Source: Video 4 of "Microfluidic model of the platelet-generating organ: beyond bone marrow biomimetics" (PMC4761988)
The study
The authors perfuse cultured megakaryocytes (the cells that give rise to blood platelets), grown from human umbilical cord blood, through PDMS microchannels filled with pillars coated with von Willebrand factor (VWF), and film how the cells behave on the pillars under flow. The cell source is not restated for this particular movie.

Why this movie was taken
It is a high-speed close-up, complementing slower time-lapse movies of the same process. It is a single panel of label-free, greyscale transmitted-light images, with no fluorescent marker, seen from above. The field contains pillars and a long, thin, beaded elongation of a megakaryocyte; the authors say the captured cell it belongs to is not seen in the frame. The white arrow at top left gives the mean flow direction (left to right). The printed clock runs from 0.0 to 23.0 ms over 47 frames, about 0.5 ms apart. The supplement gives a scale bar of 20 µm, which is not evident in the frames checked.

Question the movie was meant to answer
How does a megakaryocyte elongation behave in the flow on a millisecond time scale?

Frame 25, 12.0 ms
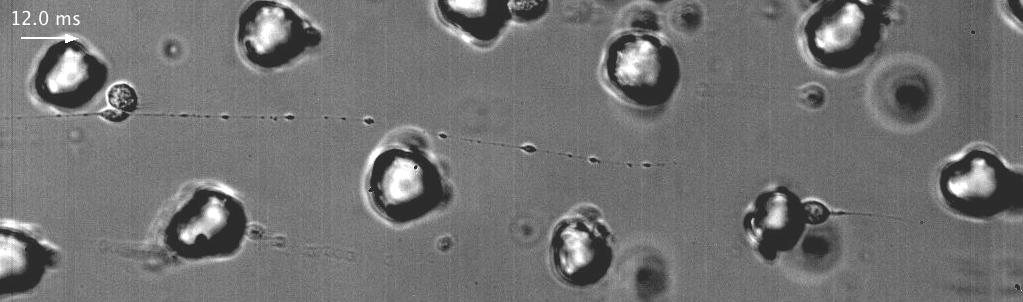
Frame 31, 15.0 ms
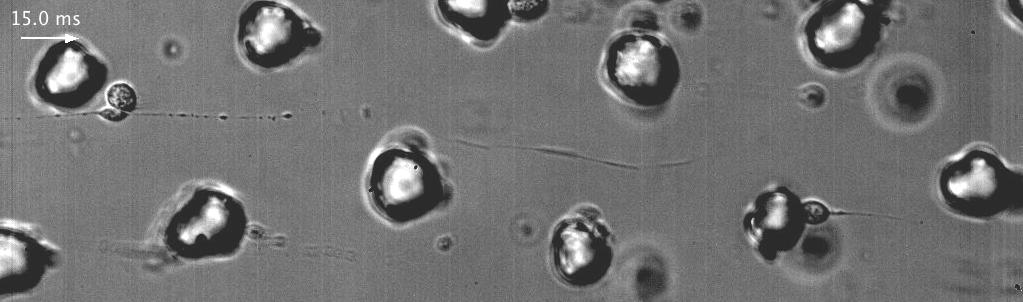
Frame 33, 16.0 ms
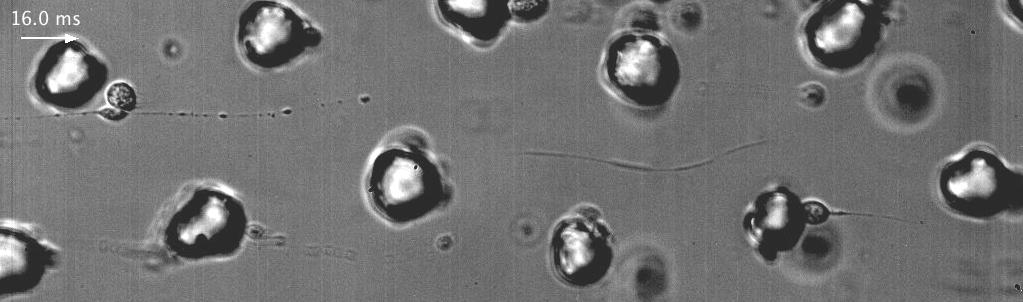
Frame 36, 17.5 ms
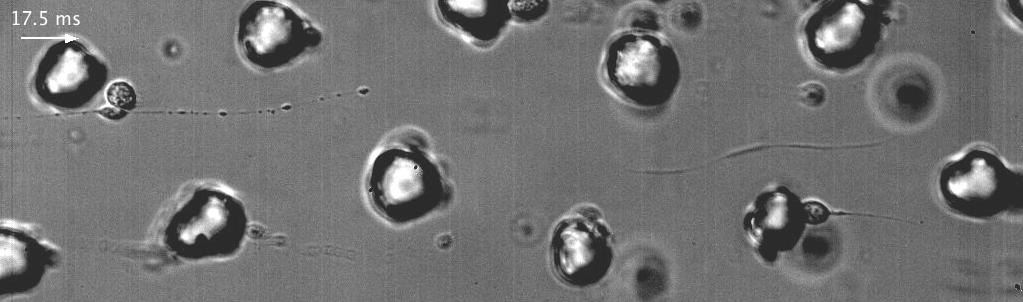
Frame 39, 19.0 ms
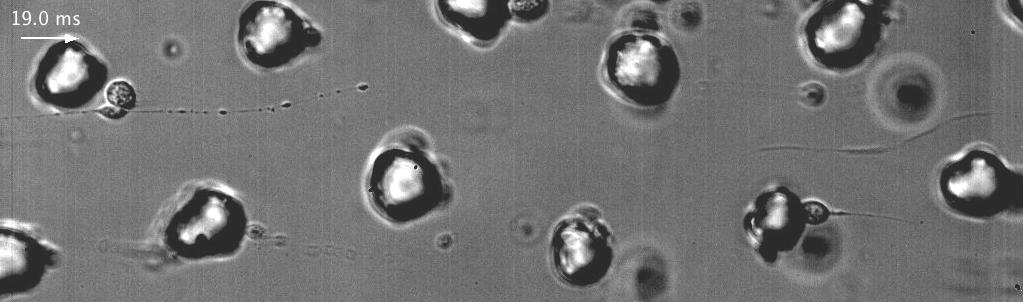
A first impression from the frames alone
Runaway failure after only a few percent of observed stretch. Seen: the creep is steady, speeds up over about 1 ms (14.0 to 14.5 ms), and continuity is lost by 15.0 ms, after a total observed stretch of only about 8% up to 14.0 ms. A uniformly thinning viscous thread would be expected to stretch much more before parting. Inference: thinning may be very local, the bridge may already have been near failure at the start, or an adhesion to the VWF-coated pillar may have let go and suddenly shifted load to the bridge. These imply different scission mechanisms, and the break itself is rarely filmed at this time resolution.

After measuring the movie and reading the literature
One platelet-thread link creeps about 10%, then snaps
In one filmed break, the link that fails in a beaded platelet-forming thread lengthens by about 8-11% in 14 milliseconds while five neighbouring links do not, then speeds up and gives way within about a millisecond; what breaks inside it cannot be seen.

This is one break in one movie; load, link thickness and pillar contact could not be tested.

A megakaryocyte thread strung with platelet-sized beads is held upstream and dragged by fast flow until it breaks beside a pillar. The first reader saw the failing link lengthen by about 8%, speed up and part, and argued that this is too little stretch for a thinning viscous thread.

The motion is real. The failing gap goes from 70.85 px to 76.47 px by frame 29 (+7.9%), while 5 of 5 other gaps keep their length. A small bead inside the gap stays fixed to its neighbour, so strain in the remaining part is about 11%. The creep is not steady: it speeds up by about half before a jump at frame 29, shared by 4 of 4 downstream beads and 0 of 3 upstream beads. At frame 30 all three upstream beads recoil, so the thread may have parted during that exposure.

I first thought the stretch sat in a short zone near the upstream bead. A bootstrap test does not support this: a faint marker within the link moves about as far as uniform stretch would carry it. Where the link weakens is unresolved.

The figure is also cut short by the start of the clip. Creep runs at 0.14-0.22 mm/s, hundreds of times the paper's mean elongation, so failure was probably under way at time zero. In Video 2, the failing gap had stretched by 16-44% over the preceding minute in 3 of 3 measurable ruptures, more than its upstream neighbour each time; one of them slowed near its end. Earlier stretch is therefore likely, which weakens the reader's argument. It does not remove it: constant-load viscous thinning fits the creep only with breakup near 55-67 ms and fails if forced to the observed time.

I favour creep and rupture of an already weak link. The creeping piece moves at about 0.5% of its later free speed, so drag is nearly constant, and upstream links, if the pillar carries no load, bear as much tension without stretching. Adhesion release remains possible, though upstream gaps do not lengthen and the pillar-side cell does not rebound.

The source says ruptures are usually preceded by a brief acceleration, at minute scale, prints this event unmeasured in Fig. S3b and simulates strong extension behind pillars (Fig. S1). A 20 fps study reports breakage in a narrow area. The addition is a millisecond, link-by-link measurement of a known kind of event.

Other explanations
(a) Viscous thinning under constant load, about 35%, overlapping with the above. Diverging at the observed time (14.75 ms) is rejected: rms 0.87 px, against 0.06 for a quadratic. With breakup time free it fits (rms 0.06-0.08) with an effective length of 16-20 px and breakup at 55-67 ms, shorter than the 51 px link. Uniform thinning of the whole 51 px would need roughly 180 ms (my arithmetic from 0.29 px/ms). For: earlier stretch before the clip is likely, as 3 of 3 Video 2 gaps stretched 16-44%; a sub-resolution neck forming in the last millisecond is not excluded.
(b) Release of an adhesion to the VWF pillar or its attached cell: about 20%. For: the link crosses the pillar halo; contact there is untested. Against: 2 of 2 upstream gaps do not lengthen before the break, and the cell/pillar region does not change beyond control after it (sd 4.09 v 4.51).
(c) Membrane tether pulled from a bead: about 15%; bead areas uninformative.
(d) Drift, splice or tracking artefact: below 3%; static beads hold to about 0.1 px.
(e) Exposure blur alone: likely part of frame 30, but frame 29 moves without upstream recoil.

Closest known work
Nearest: PMC4761988 (source, opened): same event, acceleration before rupture stated at minute scale. New here: link-by-link measurement over 14 ms.
PMC8540318 (opened at passages): bright-field at 20 fps, proplatelets fragment by fluid force 'in a narrow area'. Same: break at one site. Differs: 100-fold slower, no pre-break strain in the passages read.
PMC3667798 (opened at passages): proplatelet fragmentation on VWF at 1800 s^-1, seconds per image; no break mechanics there.
PMC7190353 (opened at passages): axons strain-soften reversibly; strain-controlled, no rupture.
PMC11706780 (abstract only): axon pearling shape, not failure.
Ten searches of open-access titles and abstracts found no millisecond pre-rupture measurement.

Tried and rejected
Localising the stretch within the link: first read as four fifths upstream of x≈406; not upheld by bootstrap. Feature at x≈388: not confirmed on the post-break tail. Pillar or adherent-cell rebound: none beyond control. Bead shrinkage feeding the link: not specific. Link thinning: thread too faint over the halo. A pillar point as drift control failed; static upstream beads used. Fits of faint features on unsubtracted frames failed. Blur versus late break in frame 30: inconclusive. Video 2 rupture at frame 339: lost piece not visible.

